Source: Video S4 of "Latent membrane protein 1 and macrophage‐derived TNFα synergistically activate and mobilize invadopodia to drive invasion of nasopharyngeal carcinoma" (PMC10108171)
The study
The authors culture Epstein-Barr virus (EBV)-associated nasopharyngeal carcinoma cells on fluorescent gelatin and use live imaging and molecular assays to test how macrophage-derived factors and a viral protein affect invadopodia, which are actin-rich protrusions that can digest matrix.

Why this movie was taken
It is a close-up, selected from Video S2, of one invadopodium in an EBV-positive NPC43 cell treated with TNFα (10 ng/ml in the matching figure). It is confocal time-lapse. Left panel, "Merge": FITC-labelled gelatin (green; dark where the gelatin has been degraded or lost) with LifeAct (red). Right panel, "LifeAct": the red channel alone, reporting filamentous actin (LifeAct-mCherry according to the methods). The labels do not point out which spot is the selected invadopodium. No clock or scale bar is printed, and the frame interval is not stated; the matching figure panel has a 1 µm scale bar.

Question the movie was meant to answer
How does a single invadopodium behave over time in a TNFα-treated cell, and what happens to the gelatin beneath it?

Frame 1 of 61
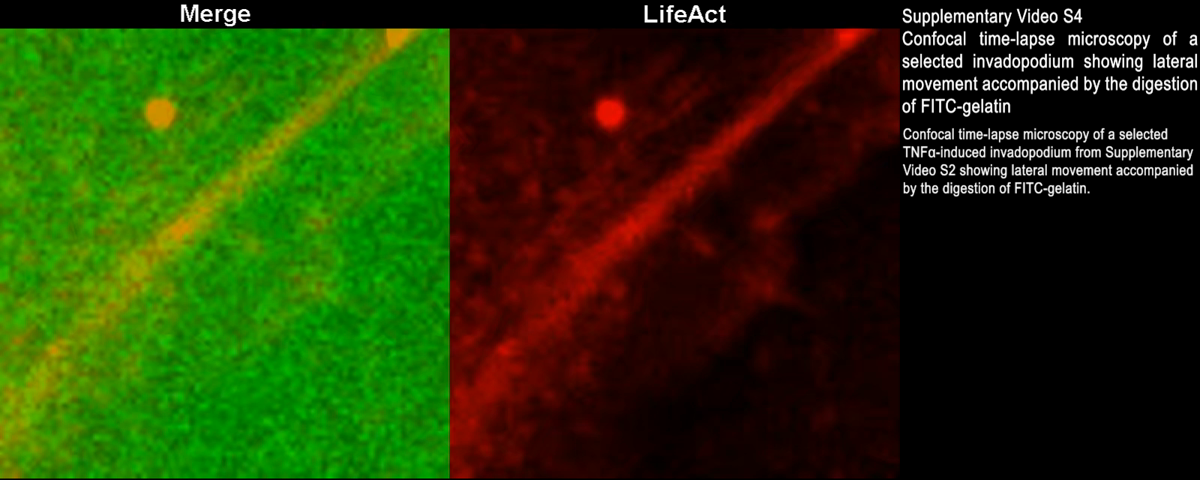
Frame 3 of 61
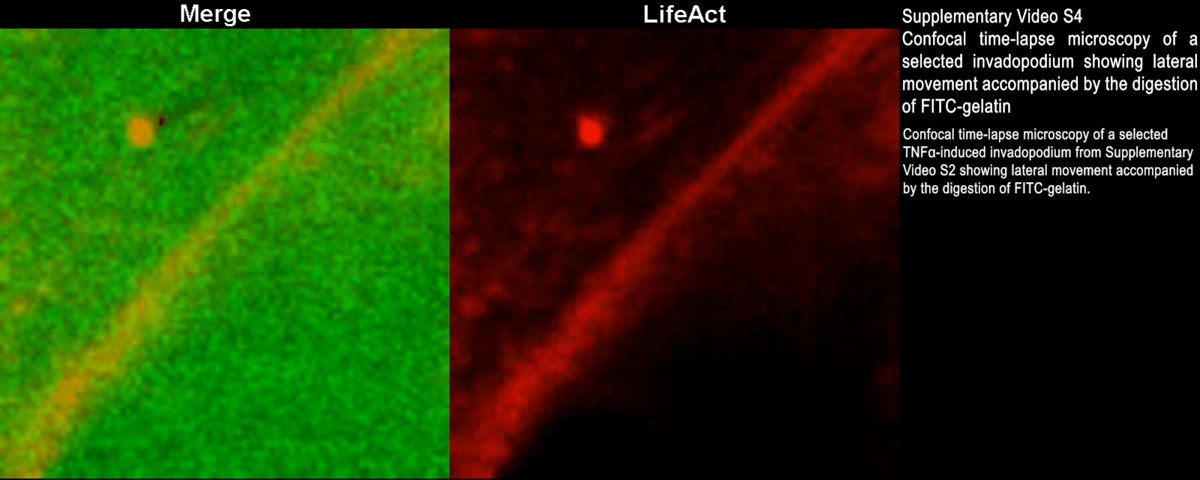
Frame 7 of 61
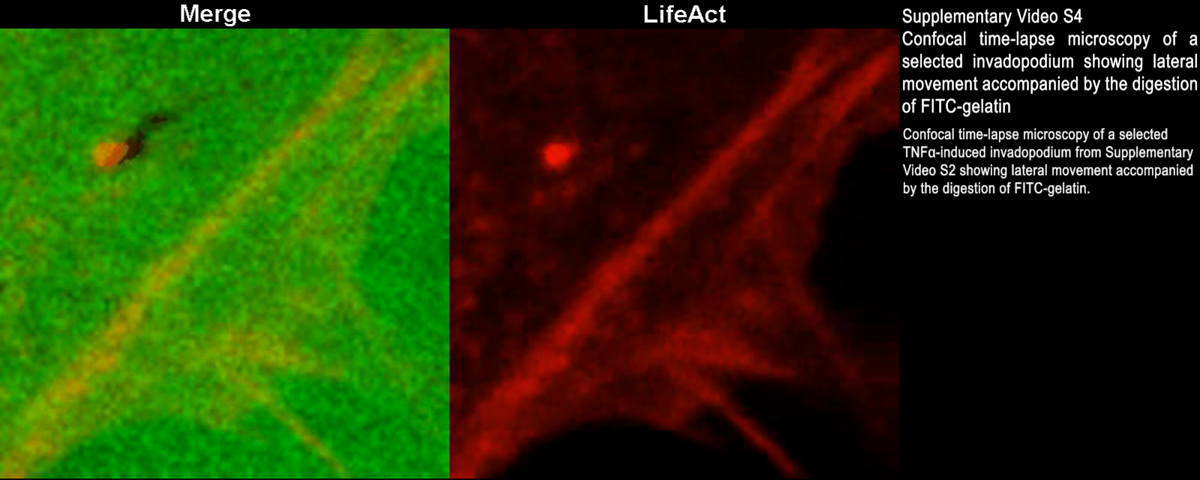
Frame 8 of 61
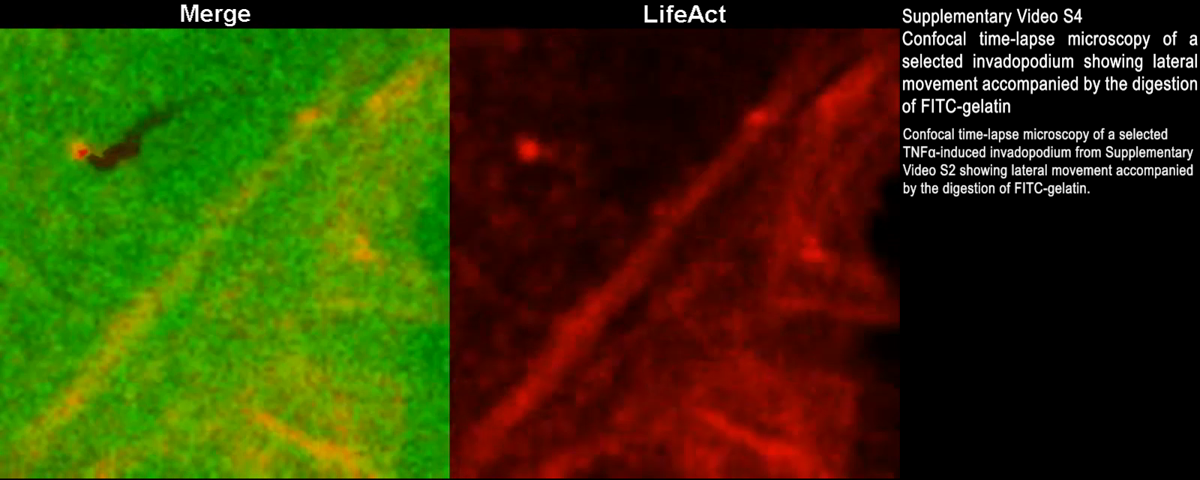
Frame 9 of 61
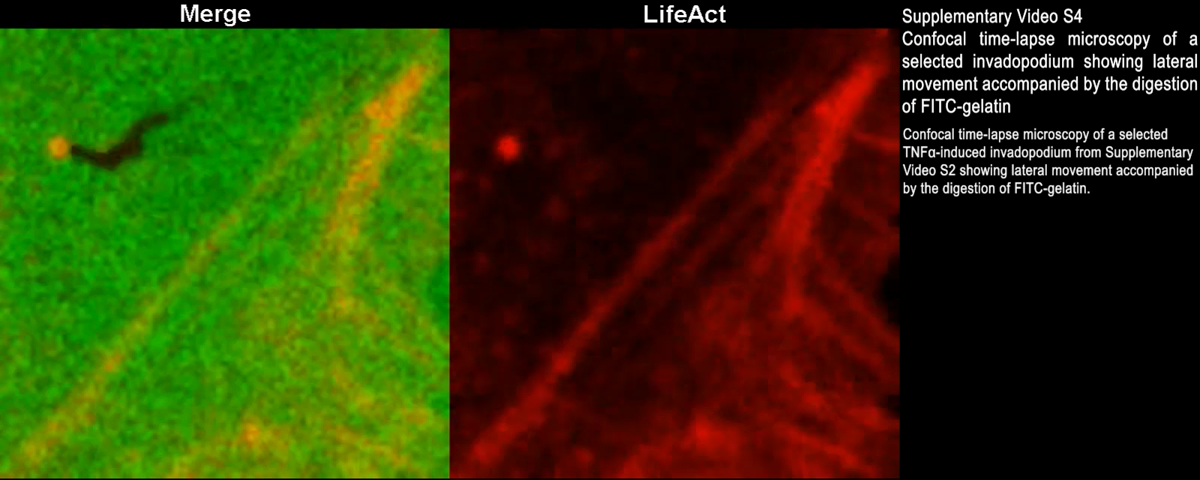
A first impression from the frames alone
Single-core tracks look self-avoiding, with cores mostly at the border of intact gelatin. Seen: the first core turns many times but never visibly crosses its groove. Its late path runs close to the neighbour's track without crossing it, and several foci near the large cleared patch sit on its rim. Inference: digestion may remove adhesive ligand or stiffness at the rear, pushing the core toward uncut matrix, so the protease would help drive the movement. Counterexamples exist: a weak focus revisits the third core's old track, and tracks meet at a junction.

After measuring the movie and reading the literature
Invadopodia tend to keep off gelatin already digested
In one TNFα-treated cancer cell, moving actin spots that dissolve gelatin ended up on old digested gelatin less often than on the mirror-image alternative, although their paths still meet, merge and fill patches, and no experiment here shows why.

First, the limits. Everything measured comes from one cell, because S4 and S5 are crops of S2. No protease was blocked, so whether digestion drives the movement is untested.

Invadopodia are actin-rich protrusions that dissolve matrix. Here they travel sideways and leave dark grooves. The first reader thought the grooves avoid one another. As a rule this is wrong. The first core never crosses itself, but runs of four steps reshuffled with the same net displacement often do the same (P 0.18). In S5, crossings are as common as in shuffled tracks (25 against 23-31). The first groove joins another in frames 50-55, and S5 grooves fuse.

A weaker bias is there. In S2 I asked whether each core's next position, or its mirror image about the heading, lay on gelatin that had been cut 40 frames (about 3.4 h) earlier. When only one of the two was cut, the core was on the intact side 44 times and on the cut side 6 times at lag 5. By track, 15 favoured intact, 1 cut and 94 were tied. Shifting the map by 5-20 px brought this to between 23:27 and 27:21, so broad drift or cell shape is not enough. With maps about 5 h old, older than the plotted core lifetimes, it was 36:9. Moving tracks onto contemporary neighbours' routes agreed: 55 of 68 informative tracks overlapped old cuts less than expected.

Several results count against a strong reading. S4 alone is never significant. S5 shows the bias at lag 3 but not at lag 5. Tracks run backwards look like tracks run forwards. The rotation test fades at the oldest maps (p 0.08; 0.055-0.25 with intact starts at 40-60 frames). Dim synthetic spots are found less often on cut gelatin (135/230 against 164/230), though bright ones are found equally. Tracks also end more often there (19/93 against 265/2188 per frame). Part of the bias may therefore be cores fading on cut gelatin, not turning away.

The authors report worm-like and branching tracks, and near-zero displacement when either stimulus acts alone. That argues that digestion is not sufficient for movement. In what I read they do not test avoidance. The nearest idea I opened is whole cells drawn back to their own footprints, which is the opposite sign.

I put the local bias at about 55-60%. Its cause remains open. More cells, with and without protease inhibition, and pre-cut edges would settle it.

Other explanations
1. Persistence plus own wake only (about 20%). For: it is enough for the S4 first core and for much of the short-delay effect. Against: effect remains with 60-frame-old maps.

2. Losing spots on cut gelatin rather than steering (about 15% as the whole explanation, likely a contributor). For: dim synthetic spots are found less often on cut gelatin (135/230 against 164/230), and tracks end about 1.7 times as often there. Against: bright synthetic spots are found equally (227/230 and 228/230), and loss of this size (my estimate up to about 1.8-fold over 5 frames) is smaller than the 7-fold imbalance at lag 5.

3. Protease activity drives the movement (about 10%, a mechanism within the best explanation). UNTESTED: needs a protease block and pre-cut edges, which no movie has. Against sufficiency: the paper says singly stimulated cells digest while their invadopodia stay stationary, and Fig. 5F plots near-zero displacement for TNFα or LMP1 alone.

4. Broad drift or geography: mostly excluded by shifted maps. 

5. Duplicate frames or stage drift: duplicates removed, grooves stay fixed.

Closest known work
PMC10108171 (source, opened in passages): same tracks, without the avoidance analysis. 
PMC8257581 (opened in passages): whole cells deposit long-lived footprints and are attracted back to visited areas (self-attracting walks). Same: a mover altering its substrate and responding later. Differs: whole cells, deposition rather than digestion, opposite sign. Left as new: a repulsive-type bias of single invadopodia to digested matrix. 
PMC5773524 (opened in passages): liprin-α1 loss reduces invadosome motility and degradation. No track avoidance in the passages read. 
PMC3423073 (opened in passages): trails of podosome-sized degraded puncta under migrating microglia. No avoidance test in the passages read. 
PMC6814785 (not opened): abstract says MT1-MMP directs invadopodia assembly independently of its proteolytic activity.

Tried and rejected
Strict self-avoidance: rejected. Forward versus reversed own-path test: no asymmetry. Short-delay occupancy, start-position and rotation tests: positive but confounded by own wake and fragmented S2 tracks (1,888 pieces, 257 with at least 6 detections). First control run returned no output and was rerun faster as checks. Isolated starts only, 40-frame map: 0.064 against 0.095, p 0.012. S8b not quantified. Protease-block test cannot be run.

